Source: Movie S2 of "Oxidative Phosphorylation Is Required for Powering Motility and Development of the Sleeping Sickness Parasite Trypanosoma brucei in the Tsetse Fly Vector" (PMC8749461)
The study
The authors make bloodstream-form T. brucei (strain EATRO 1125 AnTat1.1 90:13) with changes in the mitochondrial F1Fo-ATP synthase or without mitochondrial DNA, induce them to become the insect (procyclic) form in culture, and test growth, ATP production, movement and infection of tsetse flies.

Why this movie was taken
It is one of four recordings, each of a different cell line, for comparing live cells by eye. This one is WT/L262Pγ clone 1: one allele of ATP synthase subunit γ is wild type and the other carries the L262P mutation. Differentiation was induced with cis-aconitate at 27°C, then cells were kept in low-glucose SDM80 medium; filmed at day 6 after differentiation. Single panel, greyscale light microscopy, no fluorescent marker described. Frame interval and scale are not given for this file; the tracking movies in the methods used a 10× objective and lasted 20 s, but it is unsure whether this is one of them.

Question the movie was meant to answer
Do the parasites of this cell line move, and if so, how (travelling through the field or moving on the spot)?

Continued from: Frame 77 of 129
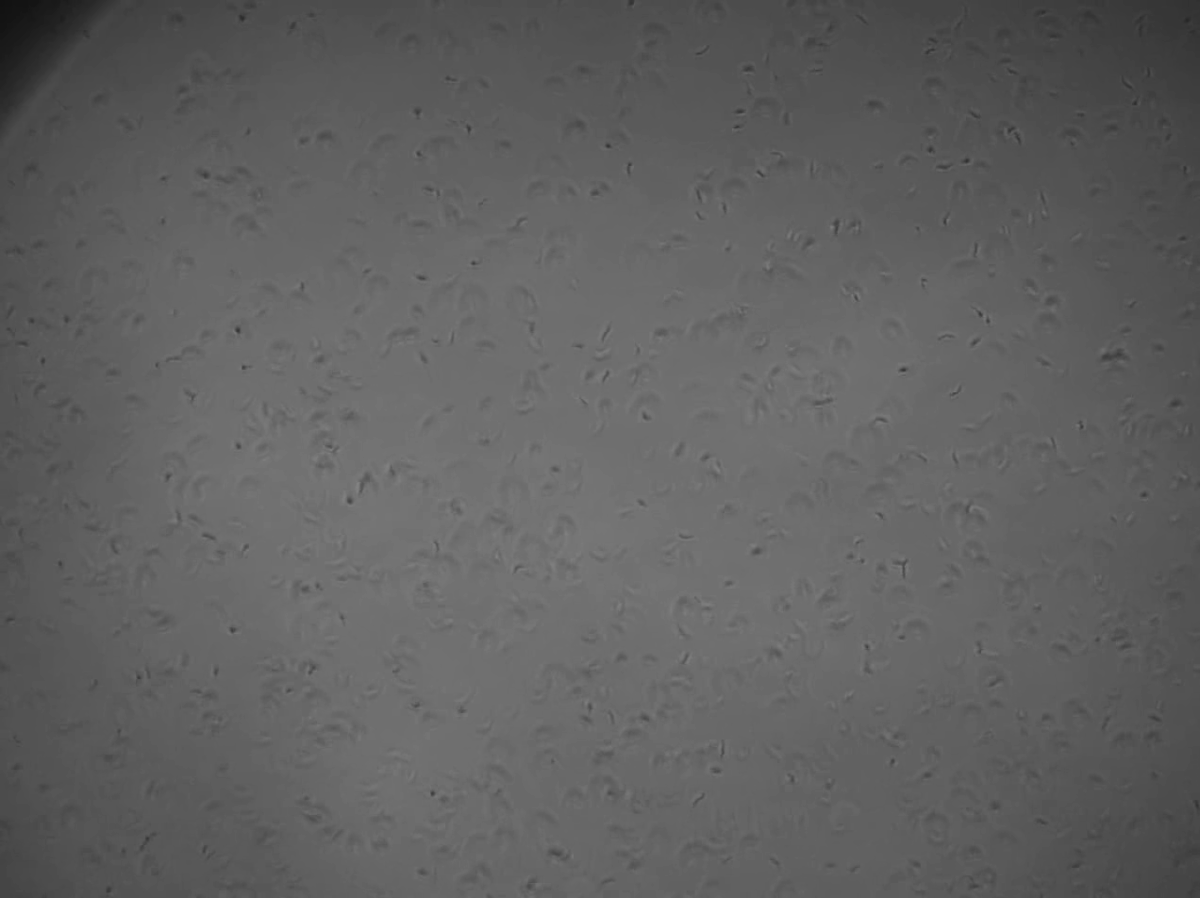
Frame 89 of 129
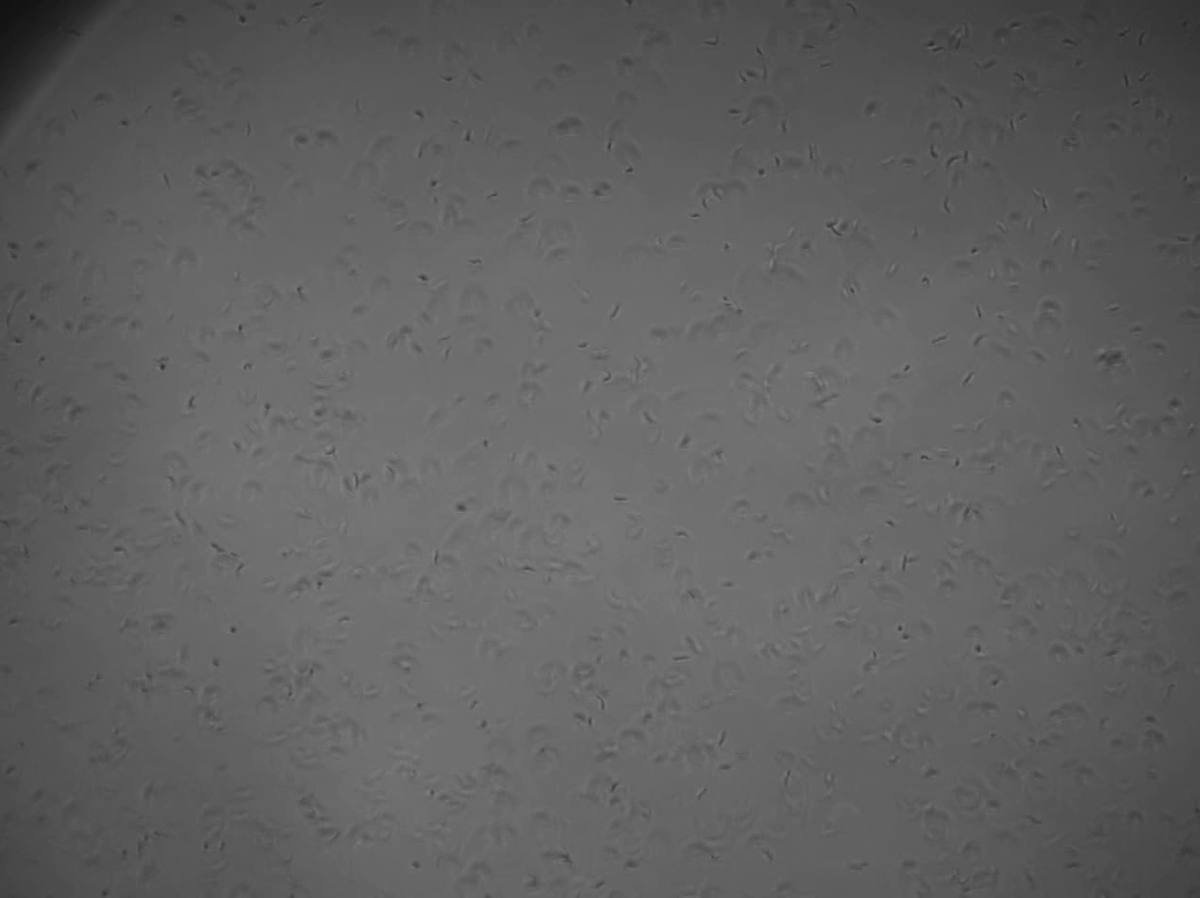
The trypanosomes continue to mix travel with turning, and a cell that had been held in a pair now moves off. In the upper right of the close-up region, the compact member of the pair opens into a streak, tilts, and advances by a little over a body length until it lies beside other bent cells. It had barely moved for many frames before this, so a pausing cell can resume swimming; either its beat became effective again or a contact that held it gave way.

Near the middle of the region, another slender cell moves about one and a half body lengths in the opposite direction. Near the centre of the field, the steady swimmer goes on for more than another body length and now lies straight along its path. Opposed headings like these again rule out flow as the cause.

In the upper part of the close-up, a compact dark dot now sits where a faint, slender cell had come up into focus. It is nearly still, while a second cell slides past against it. Because it was not there from the start, it is more likely a cell that has stopped or turned end-on than fixed debris.

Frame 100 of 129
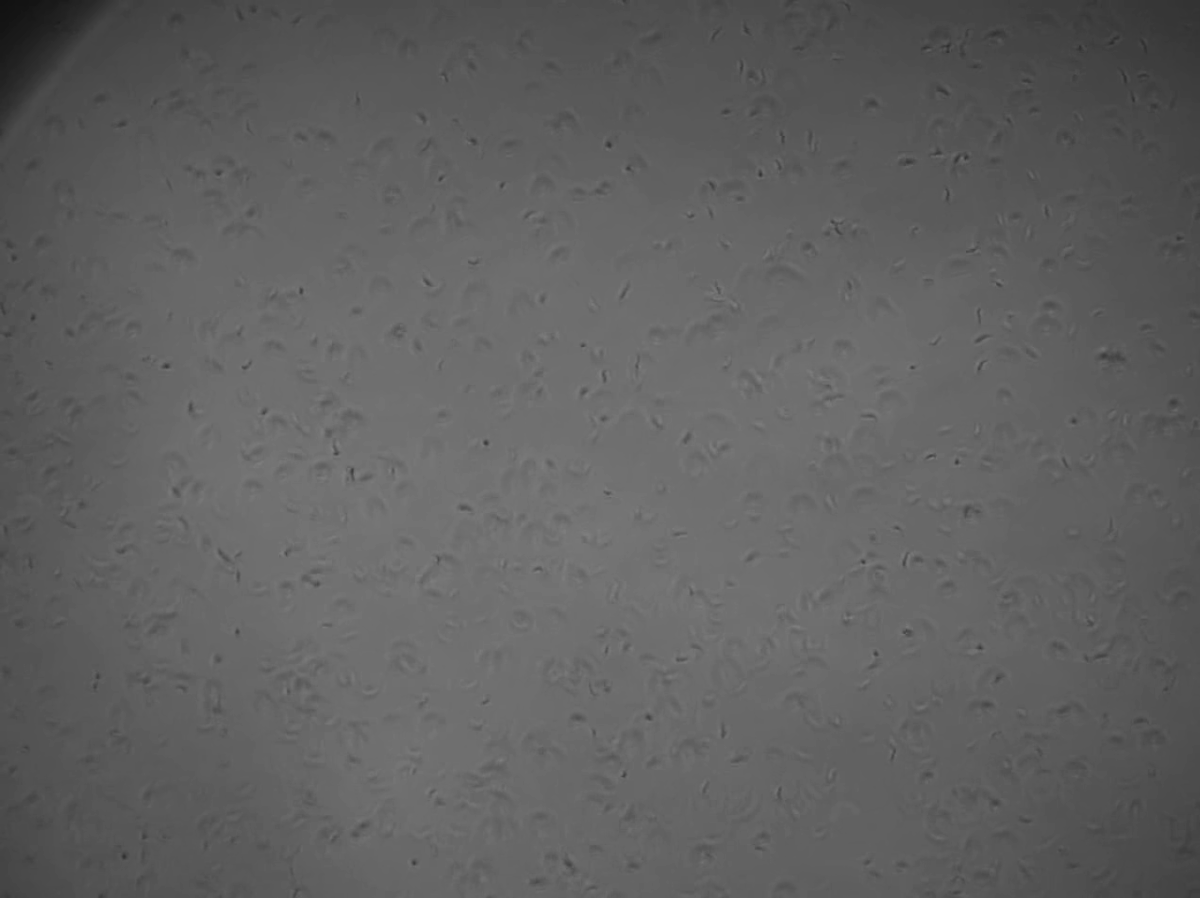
The trypanosomes keep beating, some of them on the spot and others under way. In the close-up region, two cells forming a narrow V spread apart, then draw back into a compact, more upright pair at the same site. Just above them, a bent cell shortens to a compact body, then swings out at a steep tilt with little change of place. Opening and closing within one pair fits independent dynein-driven bending in cells that touch each other or the glass, and flow could not produce it.

Elsewhere in the same region, two cells below the pair each travel a little over a body length, on nearly opposite headings. To the right of the field's centre, the small dark cell covers more than half a body length on the straight path it has held since the first frame. By now it is many body lengths from its start, so at least this cell has kept up propulsion through most of the recording.

The dark dot in the upper close-up stays close to its spot. It may be a cell that has stopped, or one turned end-on or stuck to the glass.

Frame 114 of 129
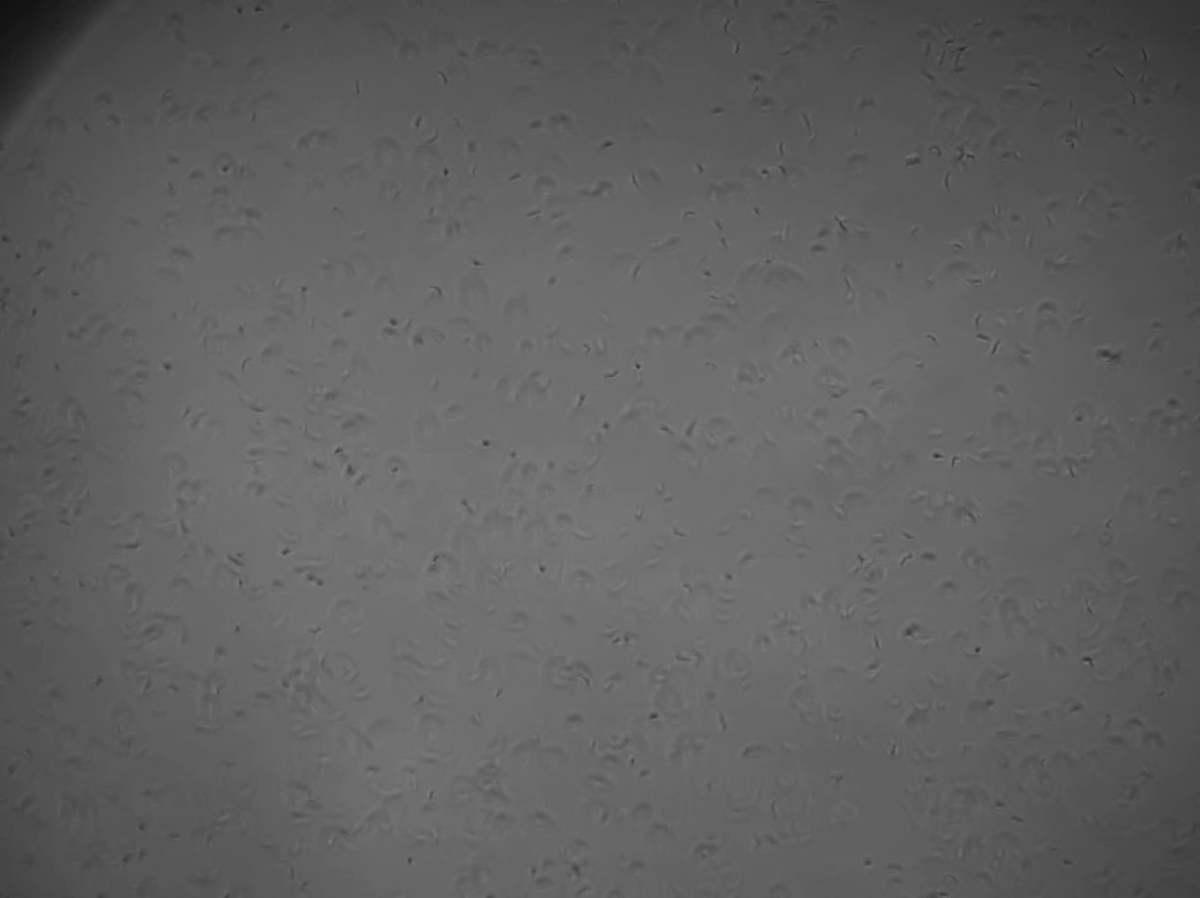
The trypanosomes keep swimming late in the movie, so their ability to travel has not visibly run down. In the lower part of the close-up region, two slightly blurred cells each glide about one and a half body lengths in nearly the same direction, while a cell not far from them moves about a body length the opposite way. Another, near the middle of the region, advances by about a body length at an angle to these. Mixed headings again point to propulsion by each cell's own flagellum.

Turning continues beside this travel. In the pair that had drawn upright, one cell curls into a compact body, straightens into a steep streak and shortens again without leaving its neighbour. At the right of the region, a small cell keeps its place with only slight changes of outline, probably seen nearly end-on.

The dark dot in the upper close-up stays within a small fraction of a body length while its neighbours move. It may be a cell that has stopped beating or become attached after coming into focus there, and no change in this interval separates these.

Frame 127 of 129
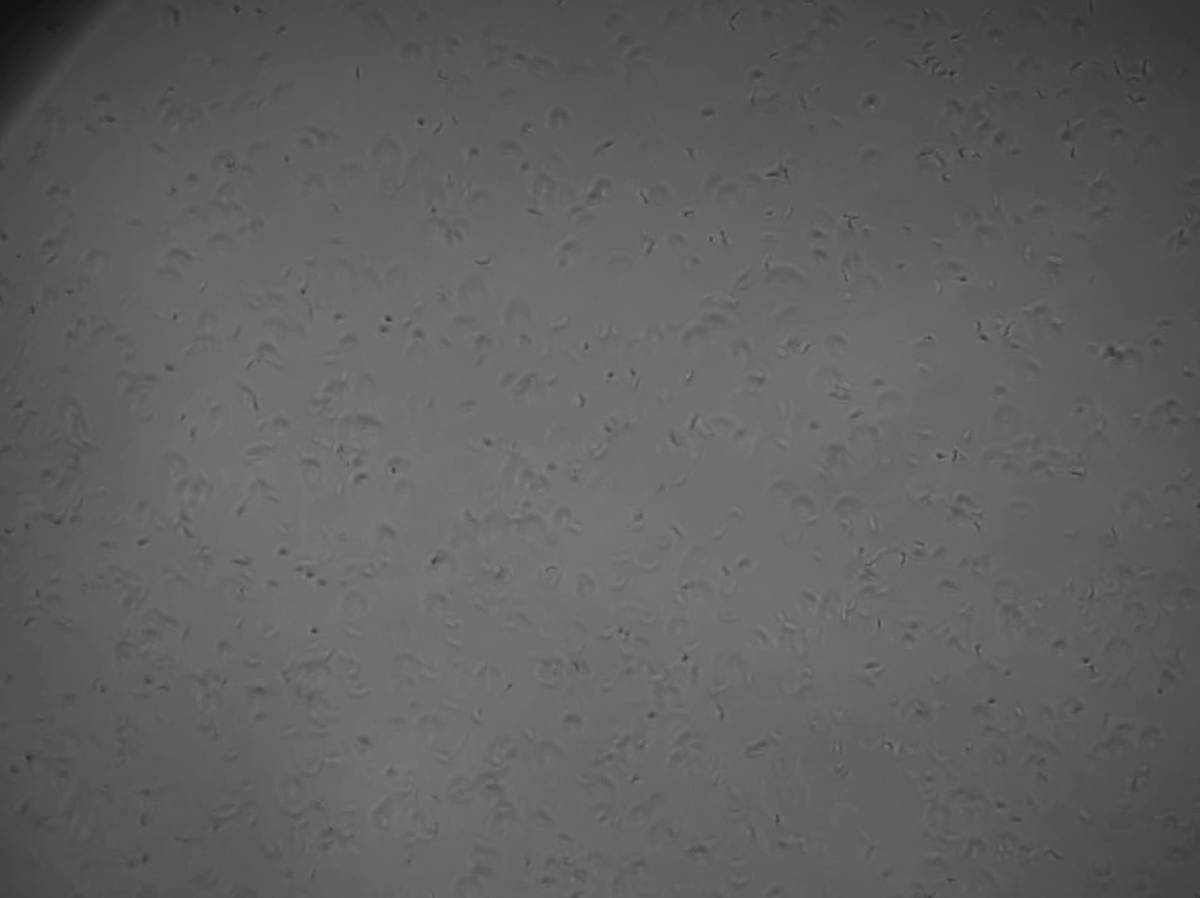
The trypanosomes are still swimming as the recording nears its end. The two gliding cells in the lower part of the close-up region go on for more than another body length each with little change of heading, and the small dark cell to the right of the field's centre covers about a body length more. That last cell has now gone about ten of its own lengths along a nearly straight path since the first frame. Such persistence needs continued net thrust, probably from waves that keep one direction.

Other cells stay put and work where they are. At the right of the close-up, one cell goes from a compact dot to a short hook and back near the same point, as a cell tethered to the glass or beating irregularly would. The dark dot in the upper close-up moves only a few tenths of a body length.

Together, these cells evidently retain ATP for beating and for travel. Missing frames and cells crossing focal planes prevent a reliable speed, and the movie alone cannot say whether the γ mutation affects propulsion.

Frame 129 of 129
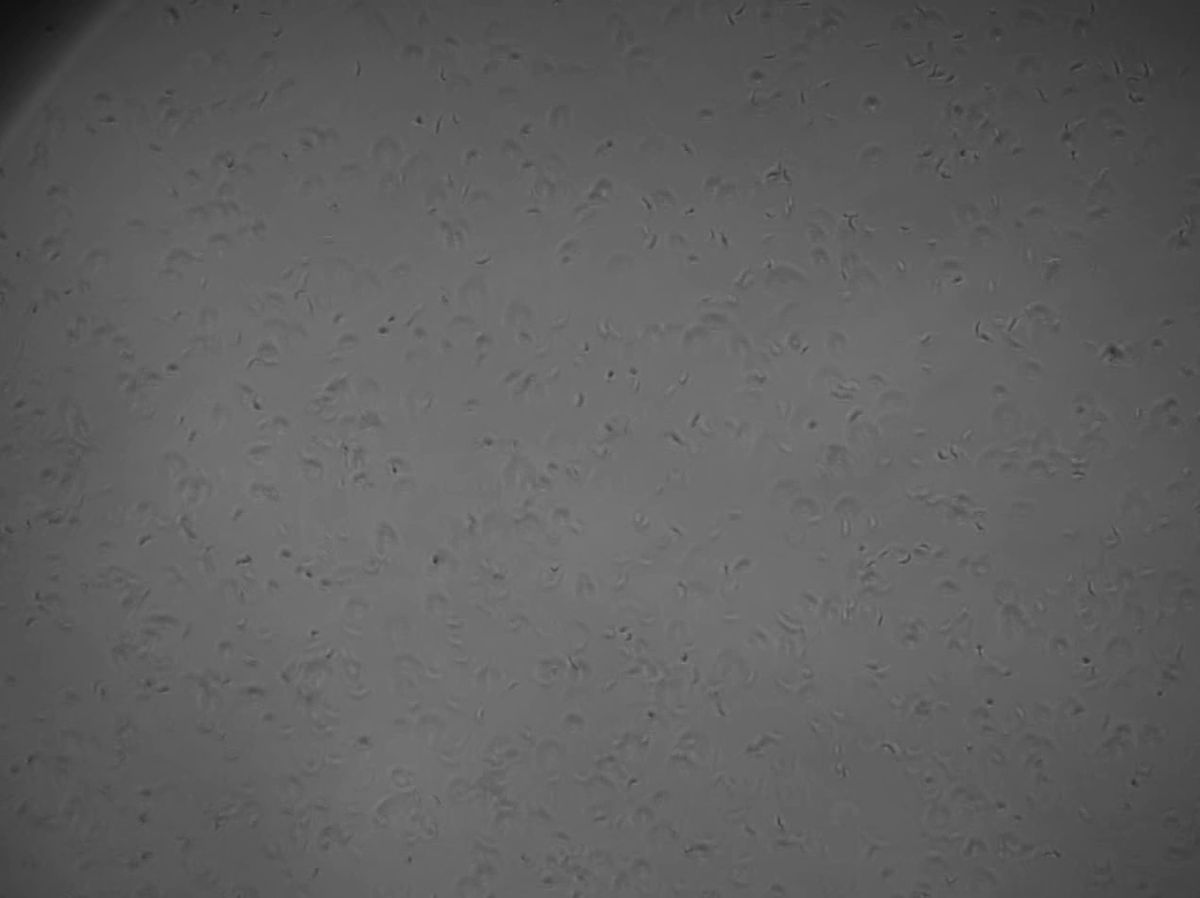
The trypanosomes are still moving when the movie ends. Even over this very short interval several cells in the close-up region shift by up to about half a body length, on different headings, and one small cell folds into a compact V at the same site. Both modes of movement, swimming and turning in place, therefore last to the end.

Almost all the change comes in the final frame, in unrelated cells. Swimmers advance there by between two and three ordinary steps along their own paths, so some frames were probably lost just before the end, and this is not a synchronised burst. The dark dot in the upper close-up moves only slightly.

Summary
*T. brucei* swims with one attached flagellum, bent by ATP-driven dyneins. Sustained tip-to-base waves carry the cell forward, whereas irregular or reversed waves make it tumble. No frame interval is given, so times are frame numbers. At frame 1 the cells are abundant, dispersed and at several depths. By frame 15 many are moving, and this lasts to frame 129, so these cells keep enough ATP for beating and thrust. Many in-focus cells can be followed along fairly straight paths. Over 30 frames about four in ten move more than a body length. Among those followed for 60 frames, about a third move more than two body lengths, and about one in ten hardly shift. One cell to the right of the field's centre goes about ten of its own lengths between frames 1 and 127.

Headings point in all directions and the field itself does not drift, so flow or stage movement cannot explain the travel. Other cells pivot, curl or tip end-on at one place. One cell in the close-up probably runs (frames 15–39), slows and curls (39–49), then runs on a new heading (49–64).

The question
Yes, the parasites of this line move, and both ways: many travel through the field and others turn on the spot, throughout the recording. The travel is self-propelled, because neighbours go in different and opposite directions. The exact proportions are uncertain, because cells crossing focal planes or one another are lost. Frames are probably missing at several points (clearest at 26, 43, 67 and 74), where all swimmers jump ahead together, so true speeds cannot be given. Cells also travel in the companion recording of the WT/WTγ line, so travel is not peculiar to this line. Steps per frame are larger here than in the three companion movies, but unknown frame intervals and differences in focus and cell density make this no test of the mutant γ allele. Nor does movement show which pathway supplies the ATP.

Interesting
1. A dense clump near the right edge persists from frame 1 to 129 while its outline changes and cells pass by. It could be cells adhering to one another or to the glass, or cells caught on debris. I am confident it persists, but not of its cause. Higher magnification with a viability dye and a flagellar marker would tell.

2. A close pair in the close-up (frames 39–64) forms when one cell swims up to another that has been pivoting in place; the two later rearrange and move on. Confidence is fairly high that this is an encounter and not two daughters still joined after division. Whether contact slows the cells is a guess. Higher-magnification tracking of many encounters, with a DNA stain to identify dividing cells, would test it.

3. Movement is uneven. A dark body in the lower close-up stays near one spot for most of the movie but keeps switching between dot and streak, so it is probably a live cell tethered or pivoting. A dark dot in the upper close-up appears only around frame 76, where a faint cell came into focus, and then stays, so it is probably a stopped or attached cell. Confidence is moderate for the first and low for the second. Tracking cells stained for viability, procyclin (an insect-stage coat protein) and mitochondrial membrane potential would test whether attachment, energy state or incomplete differentiation explains it.

